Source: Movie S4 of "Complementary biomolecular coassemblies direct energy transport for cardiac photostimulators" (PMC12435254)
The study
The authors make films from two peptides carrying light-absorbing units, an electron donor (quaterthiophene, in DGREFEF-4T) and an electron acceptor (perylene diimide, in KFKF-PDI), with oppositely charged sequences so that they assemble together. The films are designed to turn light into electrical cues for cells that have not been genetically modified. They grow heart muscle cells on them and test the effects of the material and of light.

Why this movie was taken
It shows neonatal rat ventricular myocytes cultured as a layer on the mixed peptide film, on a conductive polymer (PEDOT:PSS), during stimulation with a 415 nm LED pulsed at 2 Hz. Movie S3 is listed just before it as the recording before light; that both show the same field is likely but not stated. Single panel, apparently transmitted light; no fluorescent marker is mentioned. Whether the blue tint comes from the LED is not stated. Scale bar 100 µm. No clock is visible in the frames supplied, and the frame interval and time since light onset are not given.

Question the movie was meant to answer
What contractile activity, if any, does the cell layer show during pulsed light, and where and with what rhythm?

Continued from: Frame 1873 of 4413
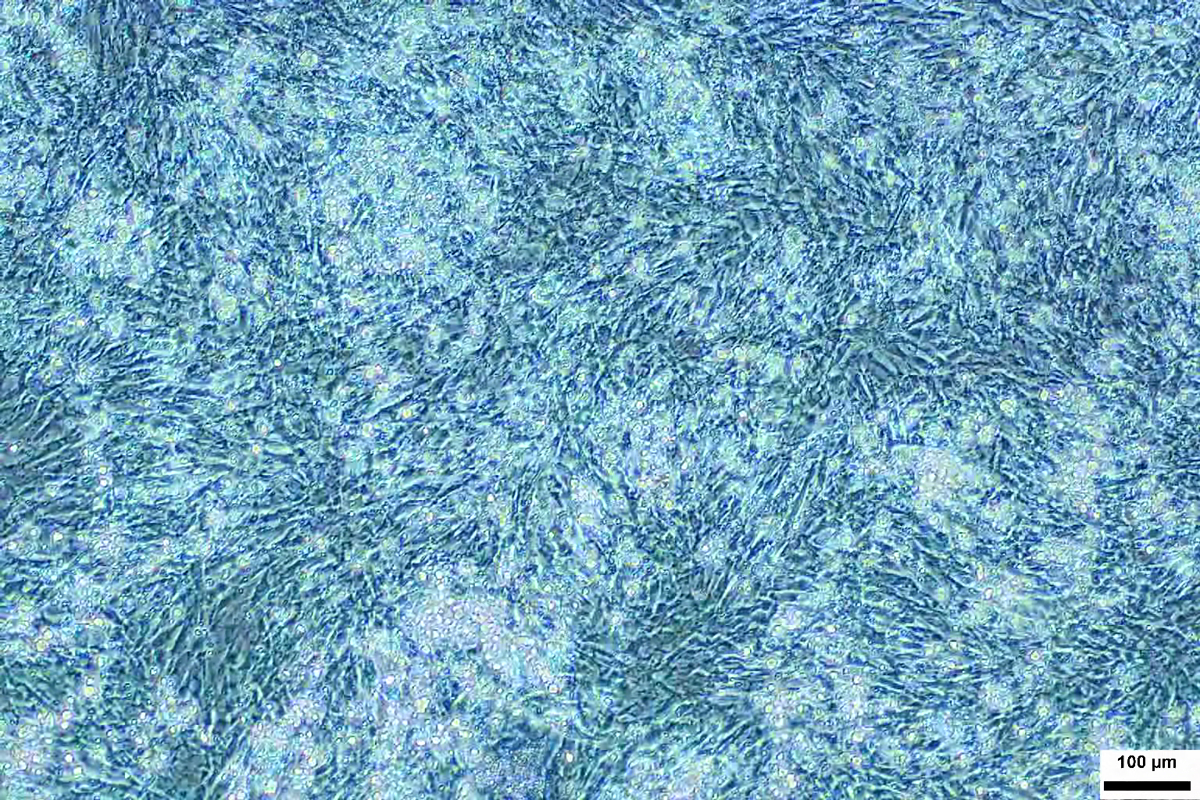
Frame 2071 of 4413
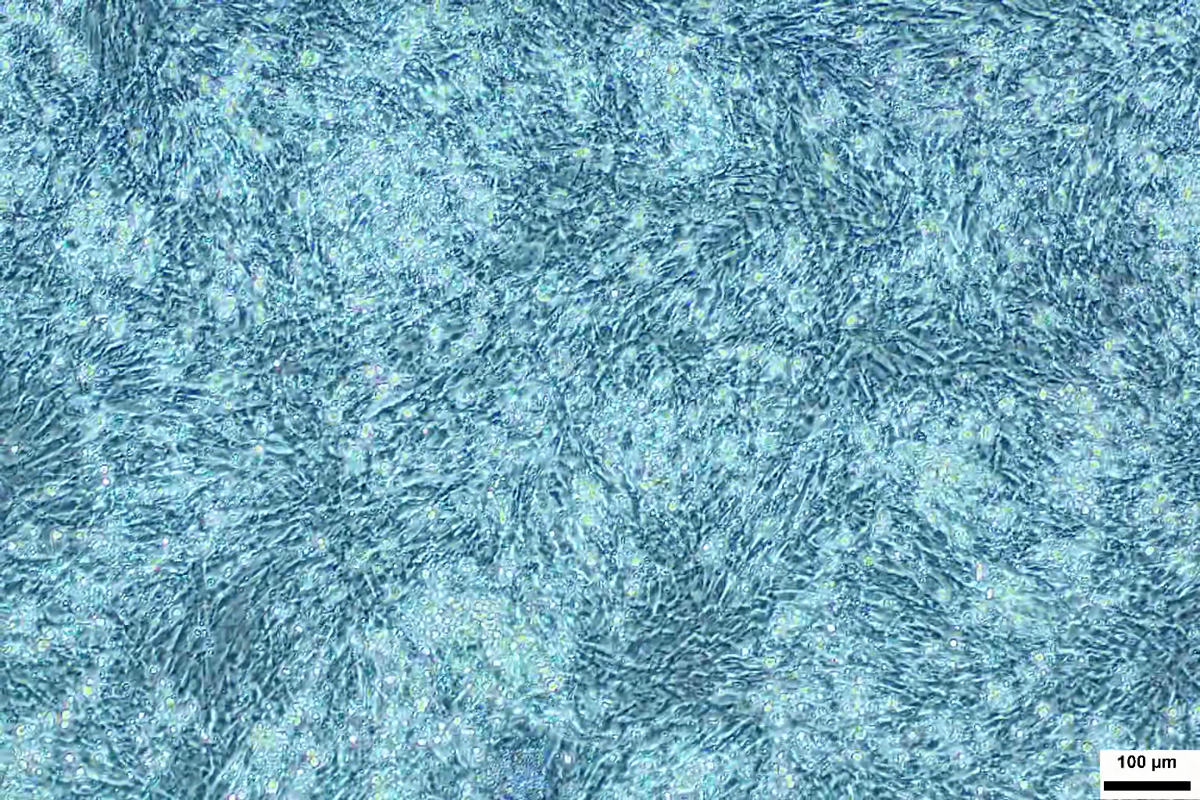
The myocyte sheet rests, then contracts in another run. It is still through a pulse near frame 1929, moves partly near frame 1945, and is displaced across the field near frames 1969, 1977, 2025 and 2049. The runs now recur at a fairly steady spacing, a little over 300 frames between their starts, while pulses arrive about every 88 frames.

A regular return of activity at several times the pulse spacing suggests a slow rhythm within the culture. In other neonatal rat cultures, intrinsic beating can be slow and irregular, about 0.3 Hz in one case (PMC5431527), and calcium cycling or pacemaker currents could set such a cycle. This movie doesn't show which acts here.

Some round bodies change between bright and dark from one look to the next. Cells rising or shortening beneath could shift them through focus, but video encoding does this too, including during rests, so I rely on the displacement of the surrounding tissue to identify a beat.

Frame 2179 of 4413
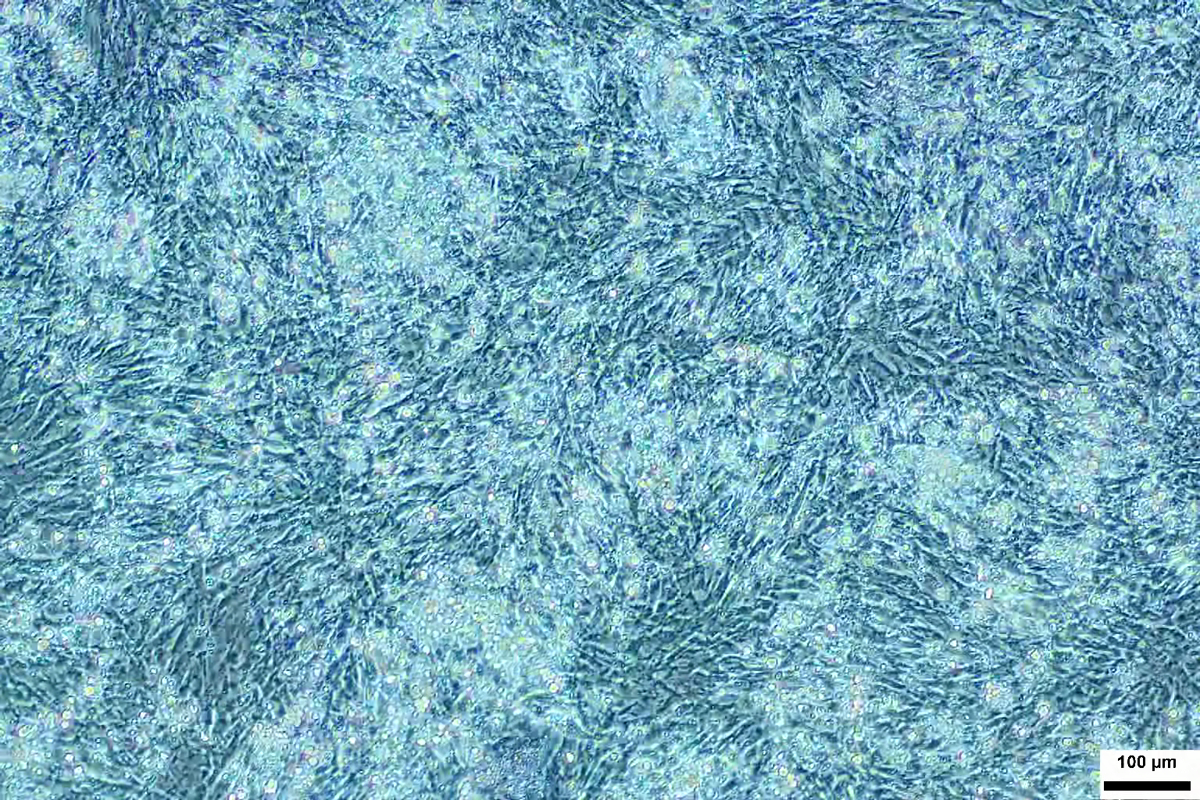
The myocyte sheet gives the last twitch of its run near frame 2073 and then rests to the end of the interval, through a pulse near frame 2105. The final contraction is as large as the earlier ones, so the run stops abruptly instead of fading through weakening beats. That would fit a pacemaking or re-entrant source that stops exciting the sheet, more than muscle that tires, though the cause isn't visible here.

Faint pulse light lingers over different groups of cells at several later moments, but video encoding can carry it forward, so it doesn't map a cellular response.

The 2 Hz rate itself is unlikely to explain why pulses go unanswered. Neonatal rat myocytes given a light-gated channel followed light pulses at 2 Hz and up to about 3 Hz (PMC5431527). These cells contract spontaneously enough to show that their contractile machinery works. Weak coupling between film and membrane, leaving each pulse below threshold, is a likelier guess.

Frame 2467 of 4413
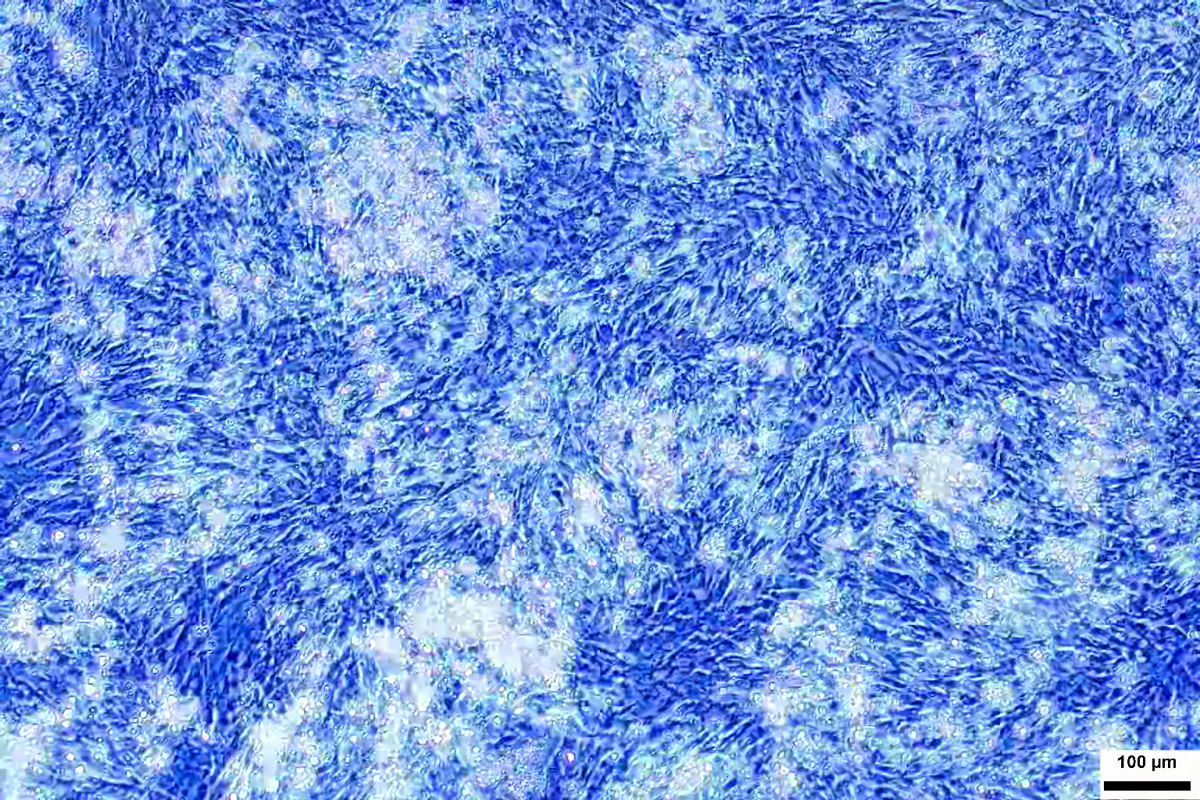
The myocyte sheet stays relaxed through pulses near frames 2193 and 2281, then enters its richest run so far. From about frame 2321 to 2457 the whole field is displaced at seven looks, sometimes two in a row, with full return to rest between groups. Twitches are seen near the start of the run with no flash on, after a flash near frame 2369, and during the flash near frame 2457, so contraction occurs at many points of the pulse cycle.

Within the run the gaps between contracted looks are uneven. Either beats come irregularly, or these looks are too far apart to follow a faster regular rhythm; I can't count beats from them.

The pulses wash out different patches most strongly, probably because the camera's exposure overlapped each one differently, so this doesn't show which cells respond. In other light-driven electrode systems, charging currents can reverse when light ends, giving cells brief, opposing voltage shifts. If this film behaves that way, net depolarization may be too short to command each beat. That is a guess.

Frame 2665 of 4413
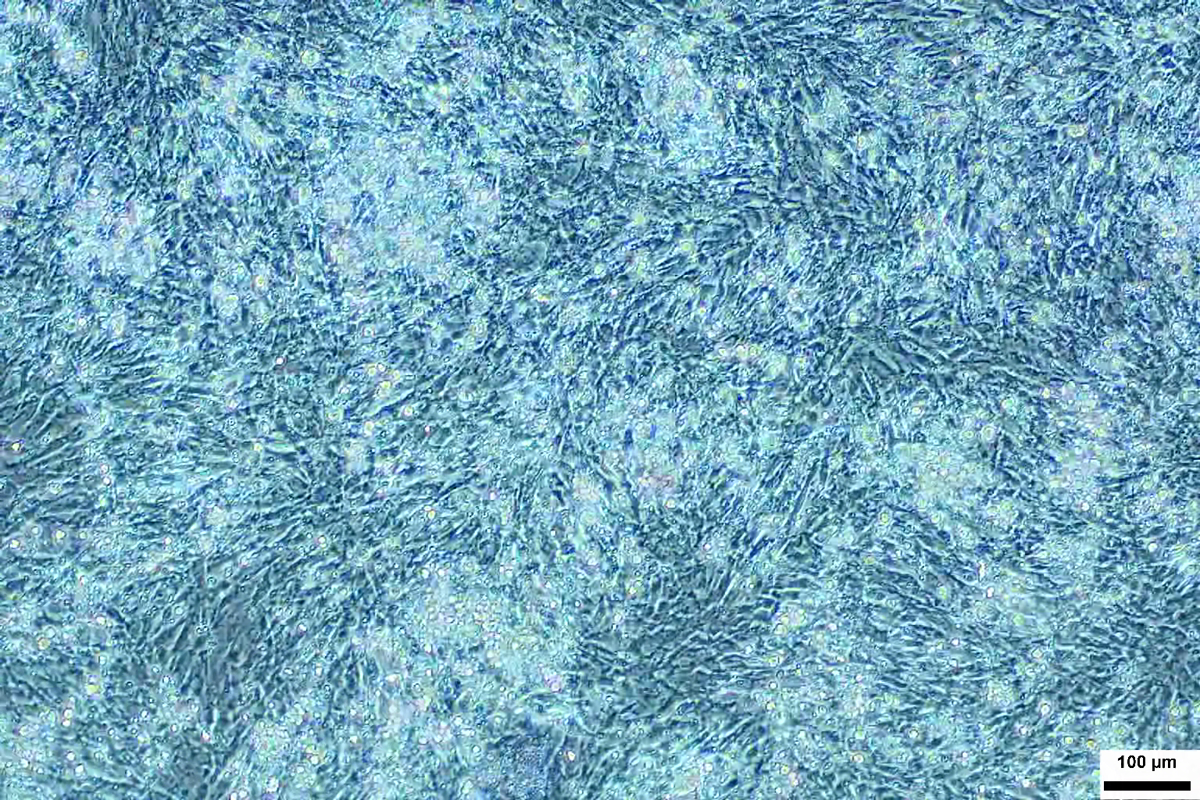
The myocyte sheet is truly resting in this interval. Elongated cells that fan out from neighbouring foci, and the patches between them, stay in place at every look through pulses near frames 2545 and 2633, and there is no slow gain in tension.

Because the same sheet contracted strongly just before, this pause is a useful test of the light. The looks fall at many different points of the pulse cycle and sweep through it more than twice, yet none catches a displaced cell. A visible twitch after each pulse should have been caught, without any assumption about the frame rate. The cells therefore are not being driven to contract pulse by pulse.

The pause could reflect membranes held well below threshold by inward-rectifier potassium current, or a pacemaking group that has fallen silent. The film may still produce small voltage changes that never reach threshold, which this unlabelled layer cannot report.

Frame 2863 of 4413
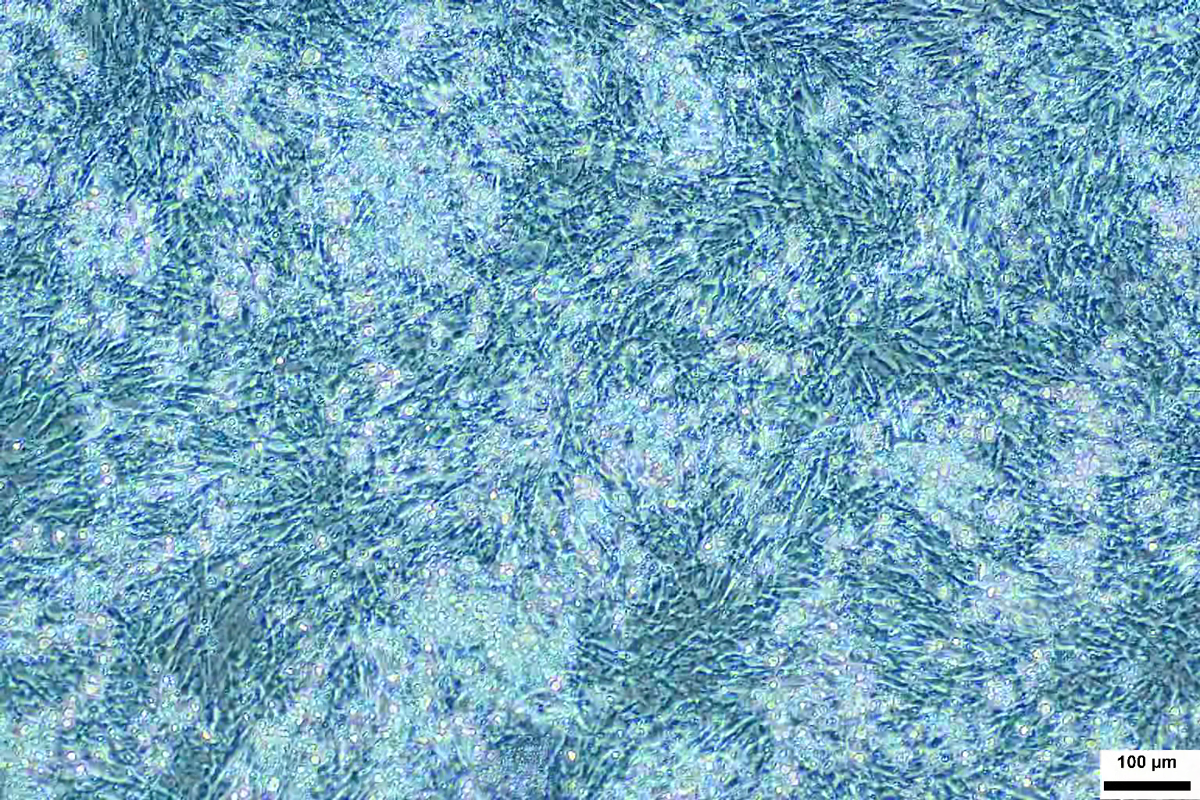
The myocyte sheet resumes contracting in a compact run, displaced across the field near frames 2681, 2721, 2761, 2785 and 2809, and then rests to the end of the interval. Movement is again greatest, about 2–4 µm, in a few patches rich in round bodies, while the cores of many fans move a micrometre or less. Cells in a tight fan pull from many sides at once, which probably cancels much of the movement, whereas a patch beside them is free to be dragged.

Two of the contracted looks fall within flashes, near frames 2721 and 2809, but others fall between flashes, so the light doesn't fix the moment of shortening.

The whole visible sheet moves in the same looks, so excitation probably spreads through gap junctions to most myocytes. Fibroblasts coupled to myocytes could load them electrically, as in other mixed cultures, but neither their number nor their coupling is known here, and they evidently don't prevent the sheet from firing together.

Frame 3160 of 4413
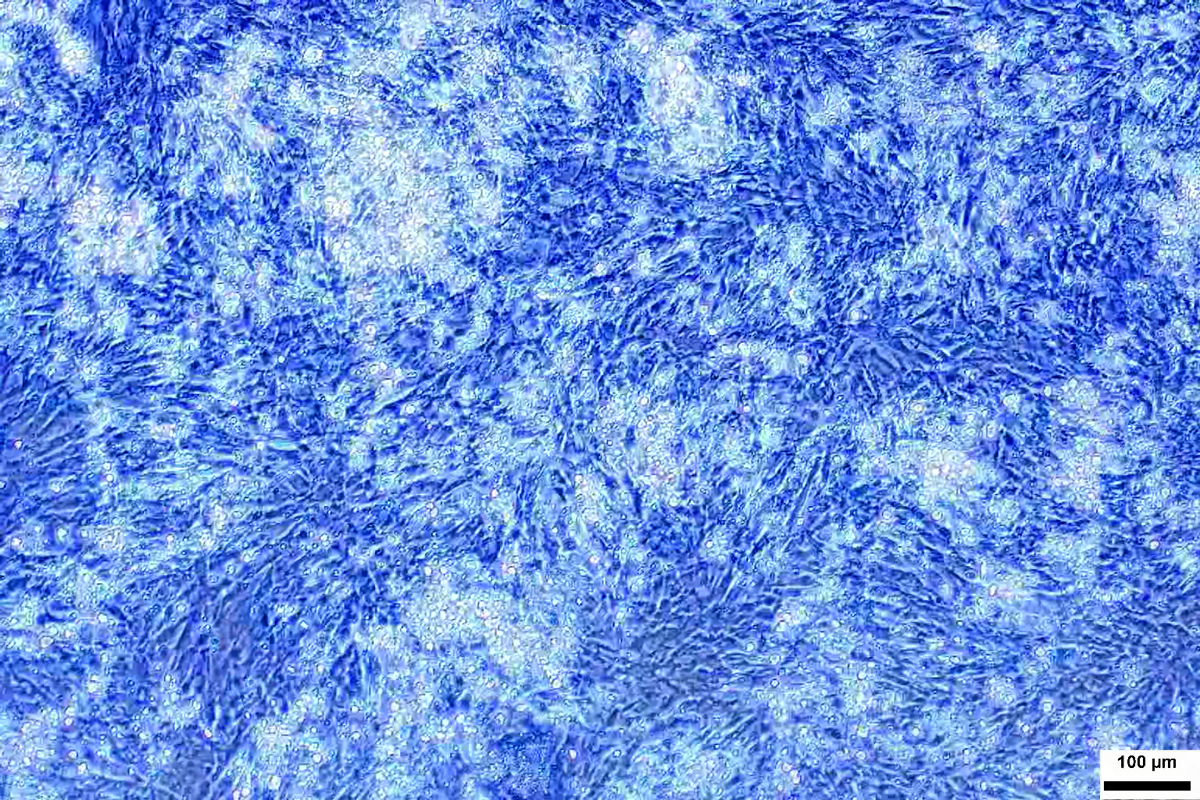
The myocyte sheet stays at rest through pulses near frames 2897 and 2985, then contracts in a further run, displaced across the field near frames 3017, 3089, 3113 and 3137. By frame 3145 it has relaxed, and the next pulse, near frame 3161, finds it at rest. That pulse looks weaker toward one edge of the field, which fits exposure timing and not a regional cell response.

No late recruitment appears: after many pulses, runs neither lengthen steadily nor merge into continuous beating, and the same patches still move most.

The sheet thus alternates between a state in which it beats and one in which pulses do nothing visible. In myocytes generally, inward-rectifier potassium channels hold the resting voltage below sodium-channel threshold, so a small depolarization is pulled back and leaves little to add to the next pulse half a second later. If the film acts mainly on the membrane facing it, leakage of current through the cleft beneath the cells could keep each push that small. That is a guess.

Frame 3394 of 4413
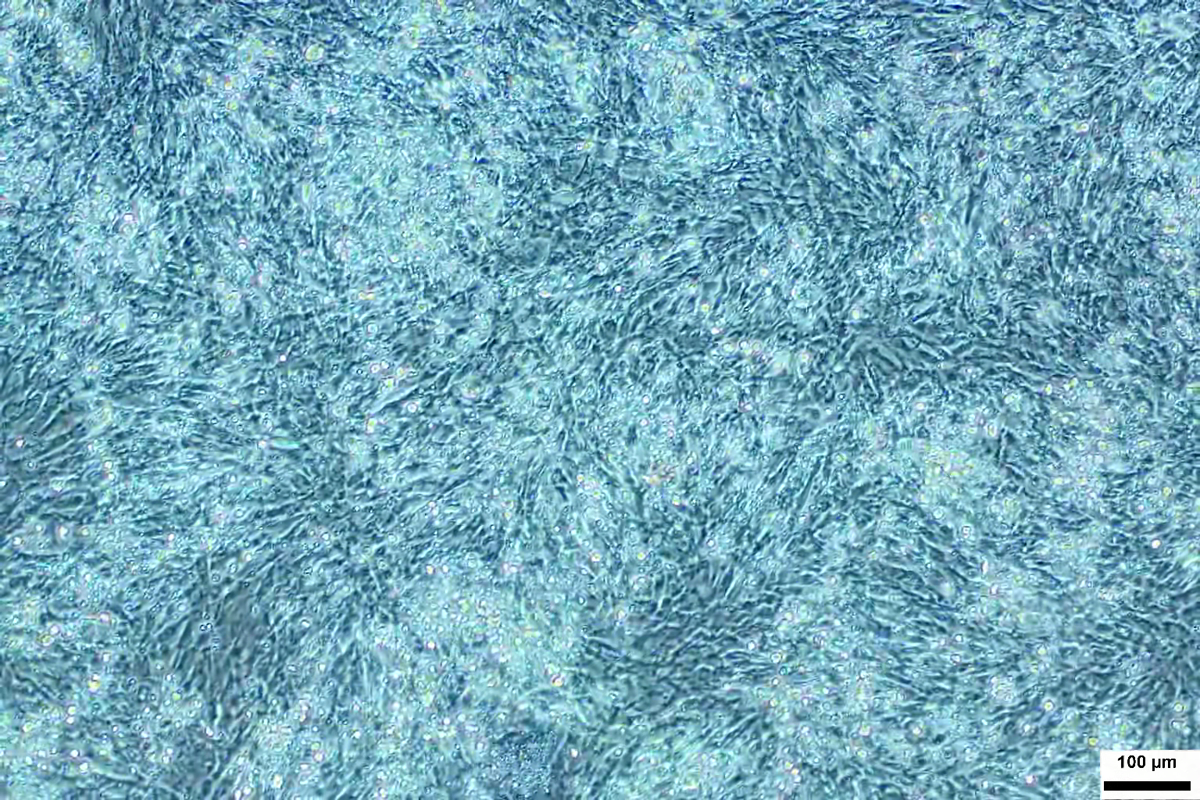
The myocyte sheet rests through pulses near frames 3161 and 3249 and begins another run during the pulse near frame 3337. The layer is already partly displaced near frame 3345, most displaced near 3353 and 3361, and partly relaxed near 3369, before returning to rest. Here successive looks catch a rise and fall in shortening, as expected when calcium is released, myosin pulls, and calcium is pumped away, or they catch different phases of repeated beats.

The run starts during a flash, but two earlier flashes in this interval produced no movement, so coincidence remains possible. Brief brightness changes in some round bodies come without movement of the cells around them, so I don't count them as beating.

The movie carries no clock. The flash spacing shows that adjacent frames can't simply be read as thirtieths of a second, so I give no duration for the contraction. What is secure is the order: rest, whole-sheet shortening, and relaxation back to the same arrangement.

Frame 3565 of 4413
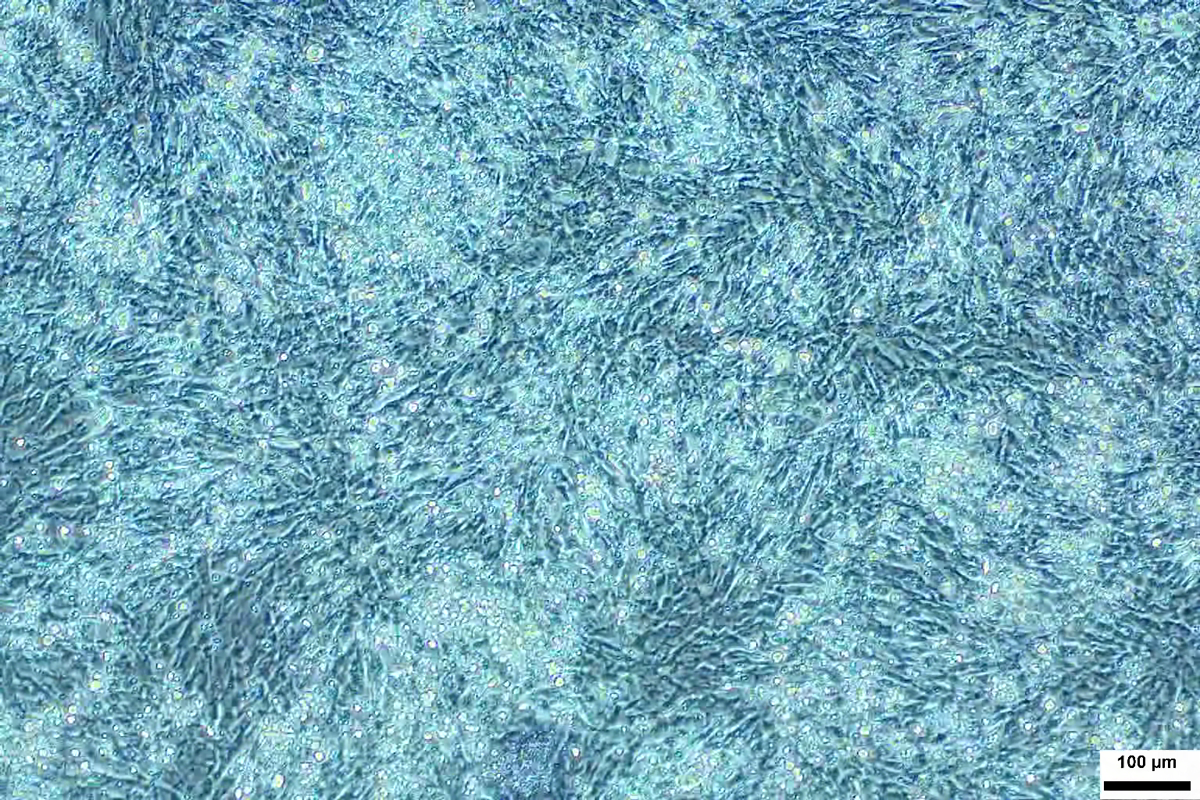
The myocyte sheet ends its run with contractions near frames 3409 and 3441 and then rests, through a pulse near frame 3513, to the end of the interval. Each contraction displaces the whole visible sheet and relaxes completely.

Myocytes elsewhere conduct excitation at roughly 10–30 cm/s, so a well-coupled sheet would carry an action potential across this field in about 10 ms. The displacement of all regions in the same looks fits such coupling, although the looks are much too far apart to follow a wave or find where it starts. The source may lie outside the field.

If any sufficiently large group of cells here were driven to threshold by a pulse during the rest, it should recruit its neighbours and the sheet should twitch. It doesn't. The light therefore seems unable to start a beat in the resting sheet, at least at this moment, even though excitation and contraction are intact.

